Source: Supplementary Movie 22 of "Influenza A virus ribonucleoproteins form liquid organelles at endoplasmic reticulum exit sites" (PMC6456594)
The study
The authors image human cells infected with influenza A virus to examine the cytosolic spots, called viral inclusions, where viral ribonucleoproteins (vRNPs: viral RNA, polymerase and nucleoprotein NP) collect, and test how cell compartments and drugs affect them.

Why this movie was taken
It belongs to a live-imaging pair comparing untreated cells with cells filmed immediately after adding brefeldin A (2 µg/mL), a drug that inhibits cargo shuttling between the Golgi and the ER. From the order of the movies this is probably the brefeldin A one, but the available text does not confirm it. A549 cells were transfected with GFP-NP and co-infected with PR8 virus (MOI 5) for 10 h. Single greyscale panel; the signal should be GFP-NP, which is incorporated into vRNPs. The printed clock, apparently min:s, runs from 00:00 to 13:55, about 4.8 s per frame. Scale bar 10 µm. The final frame is blank; the paper does not explain this.

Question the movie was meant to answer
How do the number, size, brightness and movement of GFP-NP spots compare over time with and without brefeldin A?

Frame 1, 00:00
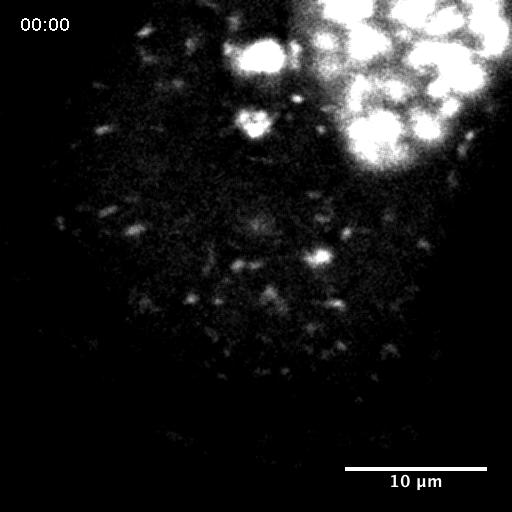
This A549 cell, about 10 h into infection, is gathering newly made influenza genomes in its cytosol. The virus has eight RNA segments, each wrapped in NP and carrying a polymerase. From other work, these vRNPs are assembled in the nucleus, exported, and linked through the polymerase to Rab11, a GTPase of recycling vesicles (PMC3120830). They then concentrate in viral inclusions, probable sites where the segments meet before packaging at the plasma membrane. Other work also describes the inclusions as liquid-like and close to ER exit sites (PMC10695400), so brefeldin A, which blocks Arf1 activation and disrupts ER-Golgi traffic, would test whether they depend on that pathway.

At time zero, GFP-NP is spread very unevenly. In the outer cytosol roughly half of it sits in many dim spots of about 1 µm or smaller, the rest in a faint diffuse pool. A few larger inclusions of about 2–4 µm lie nearer a saturated, lobed mass. One of these looks like several joined spots, perhaps smaller inclusions that have met but not rounded up. The mass is most likely the nucleus, where NP accumulates: nuclei in a companion GFP-NP movie show the same globular pattern, although no nuclear marker is present here. GFP-NP also reports free NP, so brightness is not a pure vRNP count. Movement cannot be judged yet, and if drug was added, this is essentially the starting state.

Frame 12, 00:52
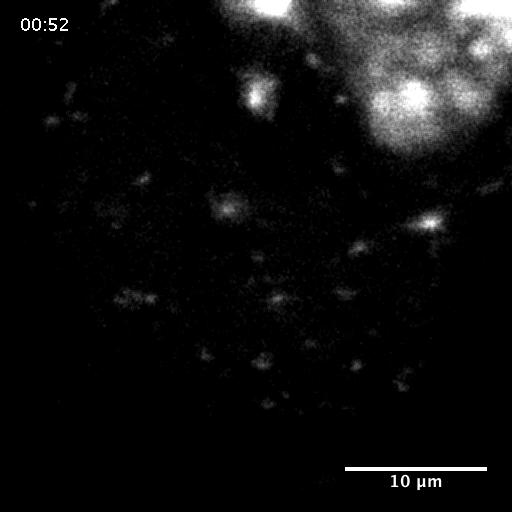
The small peripheral inclusions are mobile within seconds, while the large inclusions beside the nucleus stay almost in place. One bright inclusion in the open cytosol blurs, stretches by about 00:33, then travels toward the cell's side as a tapered spot. It covers roughly 2 µm in the 10 s to 00:43. That net 0.2 µm/s is below the 0.75–2 µm/s of most single vRNP runs in other cells (PMC3120830), so it fits motor runs broken by pauses, or slower dragging. Its stretching and partial recompaction suggest deformable material, though focus changes could mimic this. The joined-spot inclusion narrows to one bright core, perhaps fusing, and at 00:09 and 00:43 a thin strand reaches from it toward a small neighbour, a possible exchange of material.

GFP-NP dims throughout, including the nucleus, while outer spots keep about half of the outer-cytosol signal, so bleaching or focal drift is likelier than inclusions dissolving. At 00:52 distances between inclusions and the cell outline all grow by about a quarter, so the view was magnified, not the cell moved, and the printed bar did not change with it. Under a minute, none of this can be credited to brefeldin A.

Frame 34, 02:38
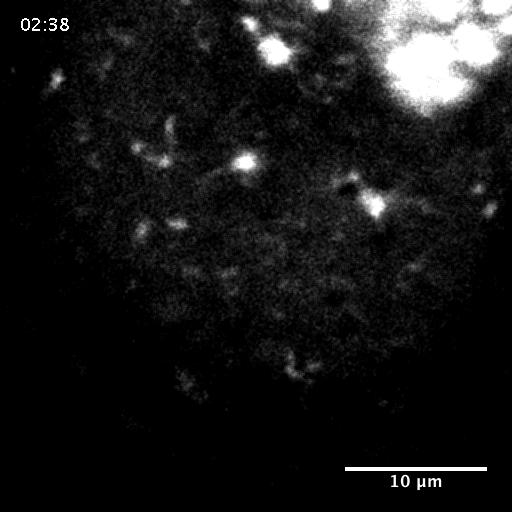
The inclusions keep moving and changing shape, and several now appear joined to neighbours by thin GFP-NP strands. The inclusion that had travelled toward the cell's side turns back after 01:26, covering about 6–7 µm in under a minute relative to a nearly still nucleus. Such a reversal fits opposing motors or bidirectional microtubule transport, though passive flow is possible. It stretches into a dumbbell with a side strand at 02:04, shows a small attached spot at 02:19, and is compact again at 02:28, with a side strand at 02:38. This supports deformable, probably liquid-like material, but I cannot tell fusion from splitting. Small inclusions farther from the nucleus also form short tails and forks, perhaps following vesicles or ER tubules. The inclusion nearest the nucleus remains one compact body.

GFP-NP brightens almost everywhere after the streaked scan at 01:45, probably a refocusing, so the earlier dimming was mainly focal drift, not bleaching. The diffuse pool gains more than the spots: the spots' share of outer-cytosol GFP-NP falls from about 55% before the streak to about 40% after it. NP may be starting to leave inclusions, but the focal change at the same moment keeps this open, and it cannot yet be assigned to brefeldin A.

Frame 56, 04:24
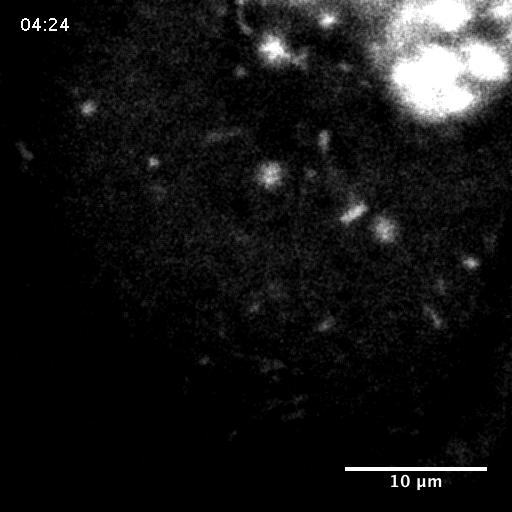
The inclusions are trading contacts with their neighbours, while the diffuse GFP-NP pool around them grows. The inclusion that earlier moved back and forth now sits beside a cluster of smaller GFP-NP bodies that form a small open network by 02:57. By 03:12 the network is branched, with a strand reaching several micrometres toward the nucleus. At 03:31 most of this signal is in one tailed inclusion beside a small ring, but from 03:50 two bodies are distinguishable, and by 04:24 a short rod lies about 2–3 µm from a rounder spot. This fits transient contact followed by splitting, probably as Rab11 vesicles or ER-associated membranes pull on soft vRNP-rich material; overlap in depth could also mimic a merger.

A second, more central inclusion, which had stayed nearly in place, loses its side strands by 03:31 and then stays round, drifting only about 2 µm, as expected if surface tension rounds it once pulling stops.

Focus or exposure still varies, because the nucleus brightens until 03:31 and then dims. Even so, spots hold only about 30% of outer-cytosol GFP-NP in bright and dim frames alike, against about half at the start. That fits small inclusions losing vRNPs or NP to the cytosol. In other work brefeldin A dissolves inclusions (PMC10154025), but its presence here is unconfirmed.

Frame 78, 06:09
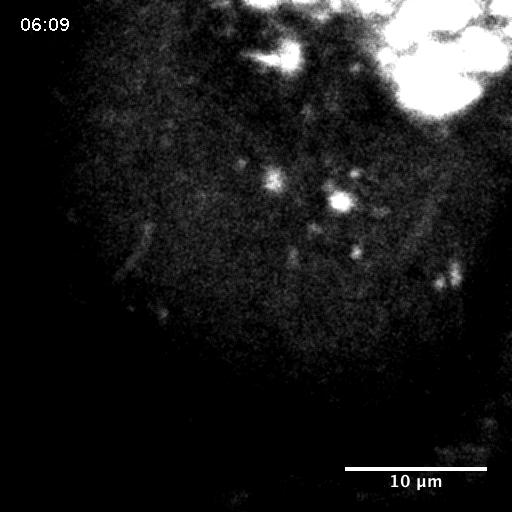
Two viral inclusions in the open cytosol below the nucleus probably coalesce here, the clearest case so far of liquid-like behaviour. The rod breaks into a short row of beads against its rounder neighbour by 04:33, and the bodies still touch at 04:57. At 05:16 they lie side by side as two blurred bodies, and by 05:50 one bright, branched body occupies the site. Within 20 s it has become a compact spot of about 1.5 µm, as surface tension would produce after fusion. The join itself falls in dim, defocused frames, so one partner leaving the focal plane remains possible.

The inclusion nearest the nucleus stretches into irregular lobes by 05:50, then becomes a round head with a 2–3 µm tail, so it is still being pulled. Faint threads several micrometres long could be NP-bearing tubules or blurred moving vesicles; filamentous vRNP signal has been reported in brefeldin A-treated cells (PMC3120830).

The outer cytosol keeps exchanging spots for diffuse GFP-NP. Spots hold about 20–25% of its signal, and bright ones are less than half as dense as at the start, while the diffuse pool is higher. The fall holds through bright and dim frames, so shifting focus alone is an unlikely cause; small inclusions are probably dissolving.

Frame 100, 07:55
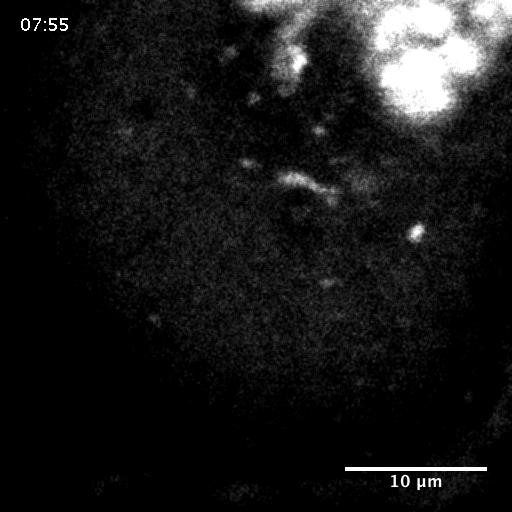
Small outer inclusions continue to give way to diffuse GFP-NP, while some inclusions near the nucleus are drawn into strands instead of settling into larger droplets. Spots now hold about 15–20% of outer-cytosol GFP-NP, and the diffuse pool looks smooth. The round central inclusion blurs away, and at its site two bodies side by side at 07:21 join by 07:36 into one bent strand about 4 µm long at 07:55. Surface tension alone would round such a body, so vRNP-rich material is probably being pulled by motors or spread along a membrane tubule; two bodies overlapping in depth could look similar.

The inclusion nearest the nucleus pulls in its tail by 06:43, then by 07:36 surrounds a dim centre, and at 07:55 is lobed with a faint strand above it. It may be wrapping a vesicle or swollen compartment, or a tubule may be curling.

The compact spot I read as a fusion product blurs away by 07:02 as GFP-NP dims in the nucleus too, so focus probably contributed to its earlier brightness and the fusion is less certain. Another compact inclusion, visible from 06:43, barely moves, so remodelling is not uniform. The loss of spots to the diffuse pool fits brefeldin A, though this cell alone cannot prove the cause.

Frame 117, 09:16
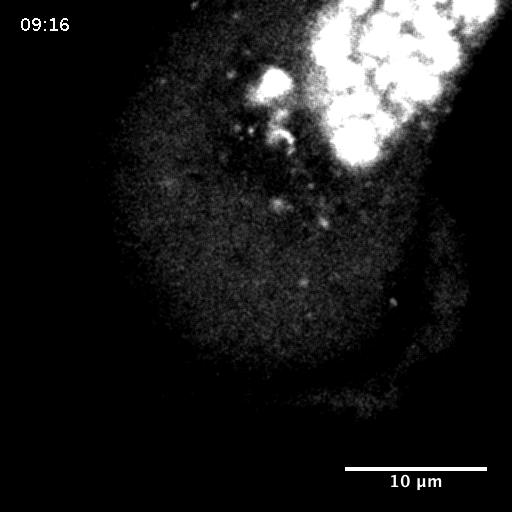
The outer cytosol has lost most of its spots: they hold only about 10% of its GFP-NP by 09:07, against about half at the start, and the rest is smooth and diffuse. Probable dissolution has therefore spared mainly the inclusions near the nucleus. The one nearest it keeps reshaping over tens of seconds, from lobed to a compact spot with fine projections by 08:48, then to a hooked strand by 09:02 that is still there at 09:16. Droplet material left alone would round up, so the vRNP-rich material is probably being pulled by motors or held along membrane. Farther out, the long strand shortens by 08:09 and only small separate spots remain by 08:24; it may have broken up, or part may have left focus. The compact inclusion I called nearly still shifts about 2.5 µm by 08:09, then fades from view by 08:38.

The cell has probably not contracted: at 09:12 and again at 09:16 its outline and the distances between inclusions shrink together by about a fifth, so the view was widened twice and scale-bar comparisons are unsafe. The large round inclusion seen at the start is back in view. The bright mass shows packed globules with dark gaps, the pattern expected of an NP-rich nucleus.

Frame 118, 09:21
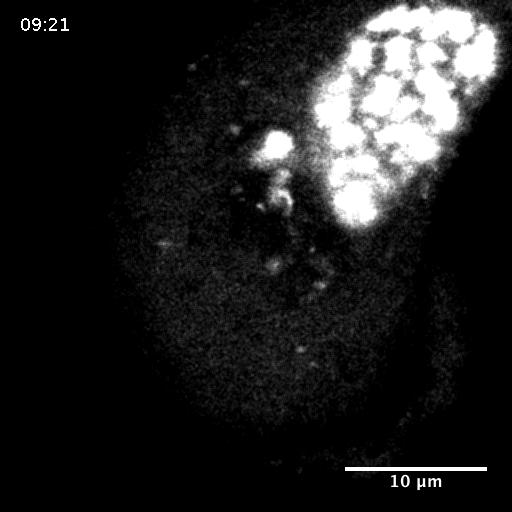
The inclusions have hardly rearranged in these five seconds: the nucleus, the round inclusion, the hooked strand and the cell outline all move about 4 µm together by the printed bar, so the view or stage was shifted rather than the vRNPs transported. Against that common shift, one small GFP-NP spot ends up roughly 1 µm closer to the hooked strand, probably by vesicle transport, though a single step with possible spot swapping is weak evidence. The strand still curves around a dim centre, so whatever holds it open persists.

The shift brings the whole bright mass into view as a closed oval packed with globules. With most of the cell visible and no other nucleus-sized gap in the cytosol, this oval is almost certainly the nucleus, with NP excluded from some internal regions. GFP-NP is dimmer in nucleus and cytosol alike, so the clearer dark gaps probably reflect less saturation or a focal change. The outer cytosol remains mostly diffuse with few spots; no separate brefeldin A effect can be read from one step.

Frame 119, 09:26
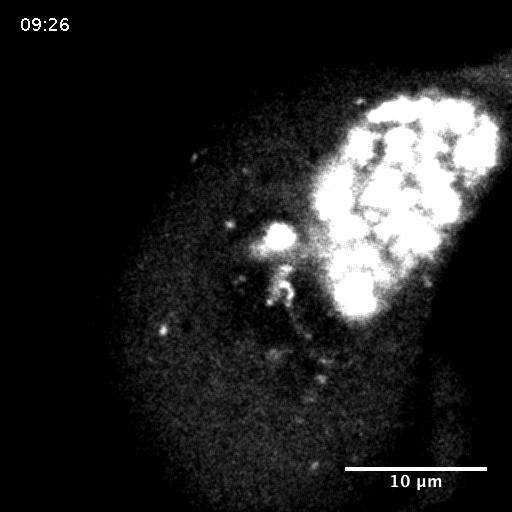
The viral inclusions keep almost the same arrangement, because the nucleus, the round inclusion, the hooked strand and most small spots all move together by about 6 µm on the printed bar. That is another shift of the view or stage, not vRNP transport.

The main new detail is a thin, beaded GFP-NP thread, roughly 2–3 µm long, running from the hooked strand to a small spot farther out. A faint fleck lay along this path five seconds earlier and small spots elsewhere are crisper too, so a slightly better focal plane probably revealed much of it. It could be vRNP-rich material drawn along a membrane tubule or a row of Rab11 vesicles; one frame cannot show which way anything moves.

The nucleus brightens and its dark gaps narrow, but the main gaps stay in the same places. The internal NP pattern is therefore real and stable over seconds. This single step does not reveal a brefeldin A effect.

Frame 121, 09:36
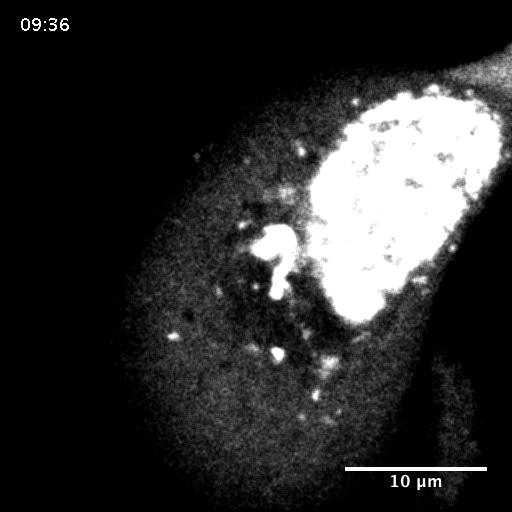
The round inclusion and the hooked strand beside it now form one continuous GFP-NP body about 5 µm long, a lobed head on a thick stalk. The link is present by 09:31, just as the nucleus brightens and blurred cytosolic spots sharpen, so a focal shift probably exposed an existing bridge. Recent fusion remains possible, but their earlier separation may only have been apparent. The stalk does not round up, consistent with vRNP-rich material held along membrane or under tension.

The nucleus now looks like a smooth-edged oval with small internal gaps, probably because saturation fills them, and discrete spots dot its border, perhaps vRNPs collecting just outside it.

The thread persists at 09:31, then fades to flecks while other spots brighten; it may have broken or left focus. Diffuse GFP-NP is low around the joined body, perhaps displaced by organelles gathered beside the nucleus. The newly visible spots cannot be credited to brefeldin A.

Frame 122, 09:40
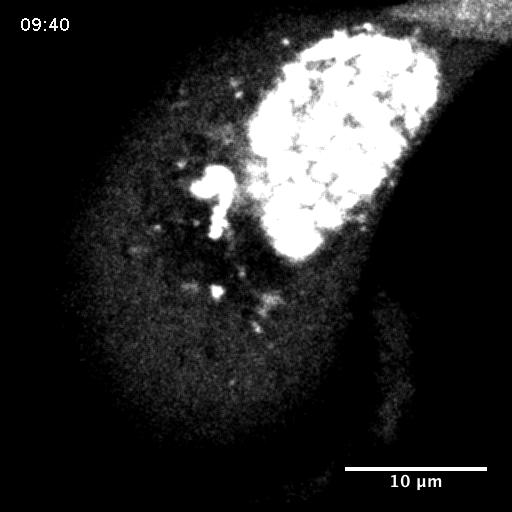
The joined inclusion holds its lobed head and thick stalk, about 5 µm long, while the whole cell shifts about 6 µm on the printed bar, again a view or stage movement. The bridge remains although GFP-NP is dimmer, so glare alone did not create it; head and stalk are joined, or touching too closely to separate. The stalk now looks narrower and knobbly, perhaps vRNP clusters held along membrane, though dimming alone could reveal this texture.

The nucleus reopens its gaps in the same places, so saturation explains much of its smooth look five seconds earlier, and NP keeps a stable pattern inside it.

Several outer spots vanish or fade. One bright spot at the cell's side is missing, and a dim smear about 2.4 µm nearer the nucleus could be it in transit, or another spot. With everything dimmer, focus is the likelier cause of these quick changes, not brefeldin A.

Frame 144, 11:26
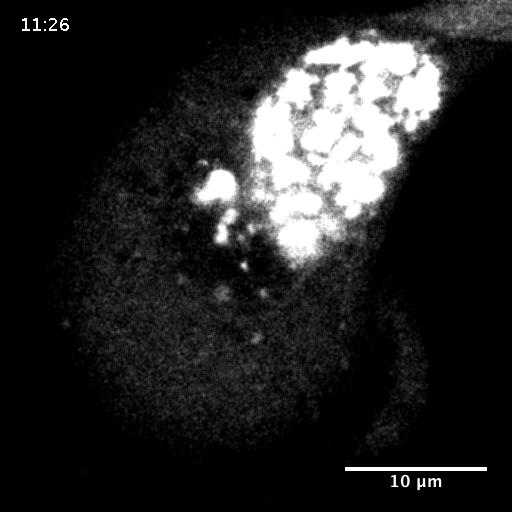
The large inclusion is now close to stationary. Over 106 seconds its head and stalk keep their places beside the nucleus to within about 1 µm, and the stalk never rounds up, so something, probably membrane or cytoskeleton, still holds it.

The stalk's link to the head is fragile. It narrows at 10:00, is thick again by 10:52, then opens at 11:07. At 11:26 a gap of roughly 0.7 µm leaves the stalk as two or three beads about 2.5 µm long. The link tracks the nucleus's brightness, so focus or exposure could mask a thin neck; beads tethered along a membrane fit as well.

Small GFP-NP spots keep changing position and shape beside the stalk, compatible with vesicle transport, though identities are uncertain. Farther out, spots still hold only about 10% of cytosolic GFP-NP, no less than before, so the loss of small inclusions has levelled off.

The nucleus's gaps widen from 11:07 without its outline changing, probably reflecting less saturation rather than fragmentation.

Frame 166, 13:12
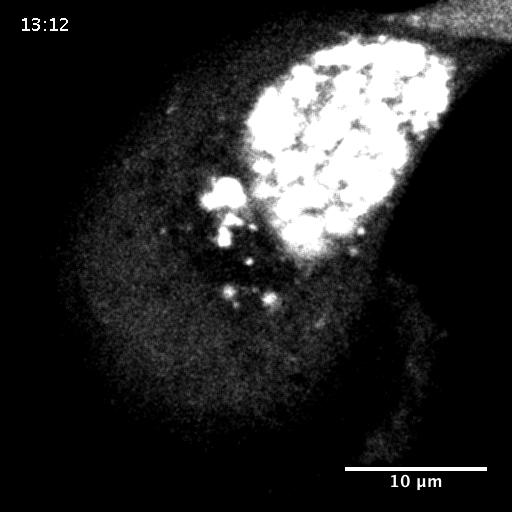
The large perinuclear inclusion stays anchored. Its lobed head and beaded stalk keep their places beside the nucleus, and the stalk bends sideways toward the nucleus at its upper end by 12:24. A gap of about 0.4 µm still separates head and stalk at 13:12, even though GFP-NP is brighter than at 11:26. That favours separate bodies held close together, probably by membrane or cytoskeleton, over a masked continuous neck. A small satellite beside the head is gone by 12:52, and the head carries a new nub at 13:12. It may have docked, but no contact is visible.

Small inclusions behave differently from one another. Two within a few micrometres of the stalk become brighter and more compact, and keep gaining after 12:38 while the nucleus dims; local vRNP accumulation is possible, though they could also be entering focus. Another near the far cell edge shifts 1–1.5 µm, partly reverses, and is reduced to a dim smear at 13:12, through transport or a brief loss of focus. A spot beside the nucleus stays from 12:00, joined by a second at 12:38.

The nucleus's gaps nearly close at 12:38, then reopen in the same places, again probably saturation. Spots remain a small share of outer-cytosol GFP-NP, so the earlier loss is neither continuing nor clearly reversing.

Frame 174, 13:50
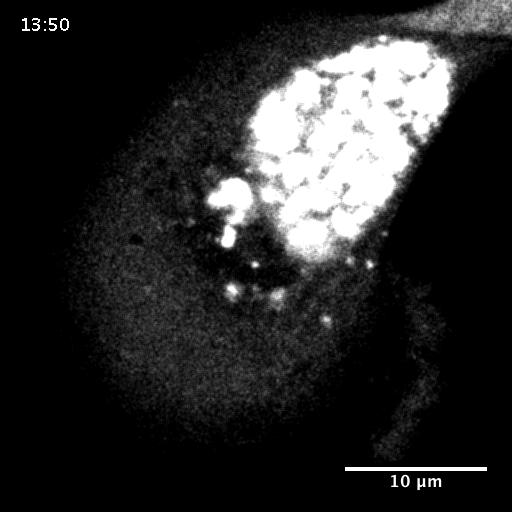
The upper stalk bead has probably docked onto the large perinuclear inclusion. The 0.4 µm gap between them is bridged by 13:26. At 13:50 a short curved neck of GFP-NP still joins them, although the nucleus is no brighter than at 13:12, so glare alone is an unlikely cause. The lower bead meanwhile hangs on by a thin or broken link. The neck shows contact, not transfer of material; tethered bodies that meet without rounding into one droplet are consistent with vRNP-rich material held along membrane.

Small inclusions stay mobile. The one toward the far edge is bright again by 13:16, shifts about 1 µm outward by 13:31, and is back within five seconds, compatible with bidirectional transport, though spot swapping is possible. A new spot appears beside the nucleus at 13:36 and stays.

The vRNP accumulation I suggested near the stalk is weakened: one of those two inclusions becomes irregular, then dims. Large perinuclear inclusions thus persist nearly 14 minutes in while small outer ones remain few, so any brefeldin A effect has been incomplete.

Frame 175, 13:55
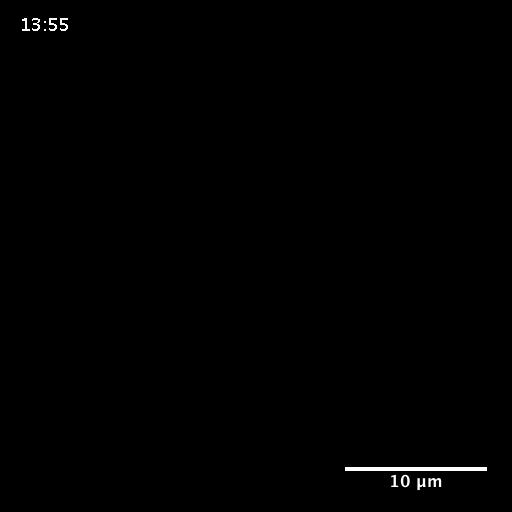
The cell's state at 13:55 is unknown, because GFP-NP is absent everywhere at once: the saturated nucleus, the inclusions, the diffuse cytosolic pool and the neighbouring cell. No biological process would plausibly do this in five seconds. Dissolving inclusions would release GFP-NP into the cytosol, and lysis would leave remnants and spare the neighbour, so an unrecorded or empty final exposure is the likely cause. This frame should not be counted as loss of inclusions.

The last usable evidence is therefore 13:50, when the large perinuclear inclusion and several small spots were still present. Over nearly 14 minutes the remaining vRNP-rich bodies stayed mobile and deformable, and the largest was held in elongated, beaded forms, probably by membrane or cytoskeleton. Most GFP-NP in outer spots gave way to a diffuse pool during the first nine minutes. That matches brefeldin A dissolving inclusions in other work (PMC10154025), but the treatment of this cell is not confirmed.

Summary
Infected cells assemble vRNPs in the nucleus. From other work, exported vRNPs join Rab11 vesicles and concentrate in soft cytosolic inclusions, where segments may meet before packaging. At 00:00 this cell has many dim peripheral GFP-NP spots and a few large inclusions beside a saturated mass that is almost certainly the nucleus. Over the next nine minutes GFP-NP moves from spots to a diffuse pool: spots hold about 50% of outer-cytosol signal at the start, 30% by 03:00–04:20, 20% by 06:00 and 10% by 09:00, then no less. Small inclusions are probably dissolving. Meanwhile inclusions travel, reverse, stretch and touch; one covers 6–7 µm in under a minute, compatible with motor runs and pauses. A possible fusion around 05:50 is uncertain because focus changed. From 07:21 inclusions near the nucleus take strand, hook and beaded forms. The large perinuclear inclusion survives almost in place with its beaded stalk, losing and regaining contact (11:07–13:26), probably held by membrane or cytoskeleton. At 13:50 it persists; the blank 13:55 frame carries no information. The view is magnified about 1.25-fold at 00:52 and widened twice at 09:12–09:16 without a change in the printed bar.

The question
Largely, for number and brightness relative to the diffuse pool; one cell per condition, and brefeldin A is not confirmed here. Bright outer spots fall from about 13 to 3–4 per 100 µm² (opening scale) by 09:00, and their share of GFP-NP falls about fivefold. In the probable untreated partner (Movie 21, 03:45) the share stays near 50%, and in a DMSO-treated GFP-NP cell (Movie 7, 5 min) it falls only from about 54% to 44%, while here it is already about 25% by 5 min. This matches other work in which brefeldin A dissolves inclusions (PMC10154025). Absolute brightness cannot be ranked, because large inclusions saturate and focus or exposure varies. Size shows no clear growth, but the changes of magnification make scale-bar comparisons unsafe. Movement persists: long excursions (00:33–02:38) give way to steps of about 1–1.5 µm (11:26–13:50), without enough tracked spots to call this a drug effect.

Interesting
1. Small outer inclusions give way to diffuse GFP-NP while the large perinuclear one survives. Loss of ER-Golgi traffic may stop small inclusions being maintained, or large ones may simply dissolve later. Moderate confidence in the redistribution, since it holds through bright and dim frames; lower in the cause, since defocus could contribute. Whole-cell z-stacks at fixed exposure, with drug, without drug and after washout, would test it.

2. Beside the large inclusion, a beaded stalk never rounds up (09:36–13:50) and lies in a zone low in diffuse GFP-NP. Membrane or cytoskeleton may tether vRNP-rich material there, and organelles may exclude free NP. Bead chains beside the nucleus also appear in the DMSO cell, so this form need not be a drug effect; filamentous vRNP signal has been reported with brefeldin A (PMC3120830). Moderate confidence in the shape, low in the cause. Test with Rab11, ER and Golgi markers, nocodazole, and photobleaching of single beads.

3. The nucleus keeps the same globular NP pattern and gaps (09:21–13:50) as brightness changes, and Movie 21 nuclei look alike. NP is probably partitioned among nuclear domains, with nucleoli or dense chromatin as possible gaps. The pattern is fairly certain, its basis is not. DNA and nucleolar labels with unsaturated z-stacks would show it.

